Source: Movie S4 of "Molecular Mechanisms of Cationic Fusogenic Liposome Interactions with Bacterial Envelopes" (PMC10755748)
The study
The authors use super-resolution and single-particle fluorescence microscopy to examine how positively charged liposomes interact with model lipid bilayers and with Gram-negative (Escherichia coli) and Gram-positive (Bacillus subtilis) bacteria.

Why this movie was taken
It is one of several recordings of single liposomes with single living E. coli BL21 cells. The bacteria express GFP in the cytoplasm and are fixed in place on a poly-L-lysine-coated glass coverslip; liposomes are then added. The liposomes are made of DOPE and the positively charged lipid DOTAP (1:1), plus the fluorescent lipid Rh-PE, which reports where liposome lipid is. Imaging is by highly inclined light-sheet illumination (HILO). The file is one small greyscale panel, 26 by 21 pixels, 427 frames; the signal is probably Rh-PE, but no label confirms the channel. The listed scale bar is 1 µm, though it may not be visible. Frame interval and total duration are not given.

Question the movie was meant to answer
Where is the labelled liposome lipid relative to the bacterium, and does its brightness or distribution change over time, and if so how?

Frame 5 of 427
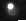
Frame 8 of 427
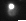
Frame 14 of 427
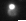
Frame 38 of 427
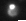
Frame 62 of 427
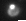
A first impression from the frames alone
The envelope labels in one direction round the cell, and the membrane next to the liposome on the other side fills last. Seen: the near flank brightens first and levels by about frame 26, the far end by about 35, the opposite flank strengthens over about 50-100, and the gap leading back to the liposome fills last, by about 125. That gap lies close to the source, yet labels after the most remote membrane. Known: free two-dimensional diffusion from one contact should label both neighbouring sides early. Inference: lipid may enter through an off-centre contact and spread one way, meet a barrier or resistant patch of the lipopolysaccharide-rich surface, or advance as an adhesive lipid sheet over the cell. Cell tilt bringing membrane progressively into focus is the main rival, because the outline also changes.

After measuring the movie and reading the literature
Liposome lipid creeps one way round a bacterium
In one E. coli cell, dye-labelled lipid from an attached liposome filled the visible cell rim in order, as a sharp bright edge that paused and moved on and reached the liposome's other side last; a second cell filled quickly from both sides.

The study asks how lipid from a positively charged liposome enters the envelope of a living bacterium. The authors treat Movie S4 as full fusion with diffusion through the outer membrane, and measure only the fading of the attached spot.

What could not be tested comes first. There is no second channel and no depth information, so a cell tilting into view cannot be excluded. I did not model a tilted cell or diffusion past a barrier. And S3, the only other cell filmed while lipid entered, fills from both sides by about frame 11. The pattern below is therefore 1 of 2 cells.

In that cell, the visible rim reaches 85% brightness by frames 15-28 on the left, 30-38 at the bottom, 57-94 up the right side and about 115 in the upper-right gap. The liposome landed further left and slid two pixels right early on, so left-first is no surprise. The late gap is more surprising, because the more distant right rim fills before it. Yet membrane within about four pixels of the liposome is hidden by glare, and at the 50% level points nearest the glare come earlier, so early label there is possible.

The edge of the advance is about as sharp as the microscope allows (0.12-0.21 µm), and at frames 70-112 the rim behind it is flat. It stalls near frames 36-56 and 96-112, then closes. Within about ten frames the liposome's right shoulder dims and its centre shifts left. A simple diffusion model gives smooth gradients instead.

Tilt has points for it: the sequence follows the cell's length, the supplement mentions TIRF mode, the right lobe brightens in two levels, the zone ahead is already half-bright, and the lower-right outline overshoots. Against it, the left and bottom edges hardly move while the right side appears, and the paper's outline already encloses the dark lobe, though when it was recorded is not stated.

I think a real moving boundary is likeliest, about 55%, in this cell alone. Its cause is untested: adhesion, cooperative exchange, or surface patches giving way in turn.

Figure 6c shows the half-filled stage without comment, and Figure 5 shows part-covered cells. The nearest other work reports asymmetric cubosome release at lipid domain edges and bilayer fronts on silica wires. My searches of open papers found no such front on a living bacterium. Envelope marking and fast z-stacks on many cells would settle it.

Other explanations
1. Tilted cell settling, or focus change: about 25%. For: sequence roughly along the long axis; the SI describes bacterial imaging as TIRF mode; two brightness levels and half-bright lobe could be defocused membrane; lower-right outline overshoots. Against: left and bottom edges nearly fixed, Figure 6c outline includes the dark lobe, flat level behind the edge. Not excluded.
2. Diffusion from an off-centre contact, with or without a local barrier: about 15%. For: landing on the left, sliding, possible hidden early label on the right, S3 behaves like two-sided spread. Against: flat plateau and sharp edge unlike the barrier-free model. A barrier model was not run.
3. Saturation, glare or display artefact: about 5%. The spot hides nearby membrane, but the far rim is unsaturated and no splice stands out.
4. Bleaching or changed illumination cannot make regional ordered increases (inference). Total signal rises about 17% over frames 50-100, then drops about 5% near 102-104.
5. A pure liposome sheet is one version of the front. Spot sigma is 1.7-1.9 px against 1.2 in S2, so the particle may be large; a single 184 nm shell (about 0.1 µm²) could not cover a cell of about 6 µm² undiluted (inference from the paper's values).

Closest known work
Nearest opened: PMC10755748 (source paper). Same event, described as diffusion throughout the outer membrane, with the half-filled stage visible in Figure 6c. Left as new: the measured order, sharp edge, stalls and late upper-right gap in this one cell.
PMC6776645 (opened, passages): cubosomes on supported bilayers; not a point source; asymmetric release at the edge of two lipid domains. Differs: flat model membrane, no living cell.
PMC11869362 (opened, passages): bilayer fronts cross silica nanowires and flat silica at 4.6 and 1.4 µm/s. Same: a moving bilayer front on curved surfaces. Differs: silica, many vesicles, faster.
PMC8763928 (opened, passages): cubosome lipid lies on the Gram-negative outer membrane with little penetration; no single-cell front.
PMC9737989 (opened, passages): labelled outer-membrane vesicles fuse with E. coli; no spreading pattern in passages read.
PMC4276291 (opened, passages): lipid probe FRAP in the E. coli inner membrane; a different membrane.
PMC13043748, PMC5852019 (search listings only): confined lipopolysaccharide and protein islands.

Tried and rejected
Large in-plane movement of the whole cell: rejected, as left and bottom edges move 0.3 px or less. Barrier-free point-source diffusion: modelled with centred and offset sources; smooth gradients only. GFP bleed-through as the dim early body: unlikely, since the right lobe inside the outline was nearly dark at first. One ray of the first kymograph (60 degrees) was caught by the scale bar and discarded. The frame-26 front fit had a negative baseline and was not used. Liposome totals come from clipped-Gaussian fits and are rough. Frame interval unresolved: SI exposures are 10 or 22 ms, but by eye the 5 s panel resembles frames 60-70, about 75 ms per frame.

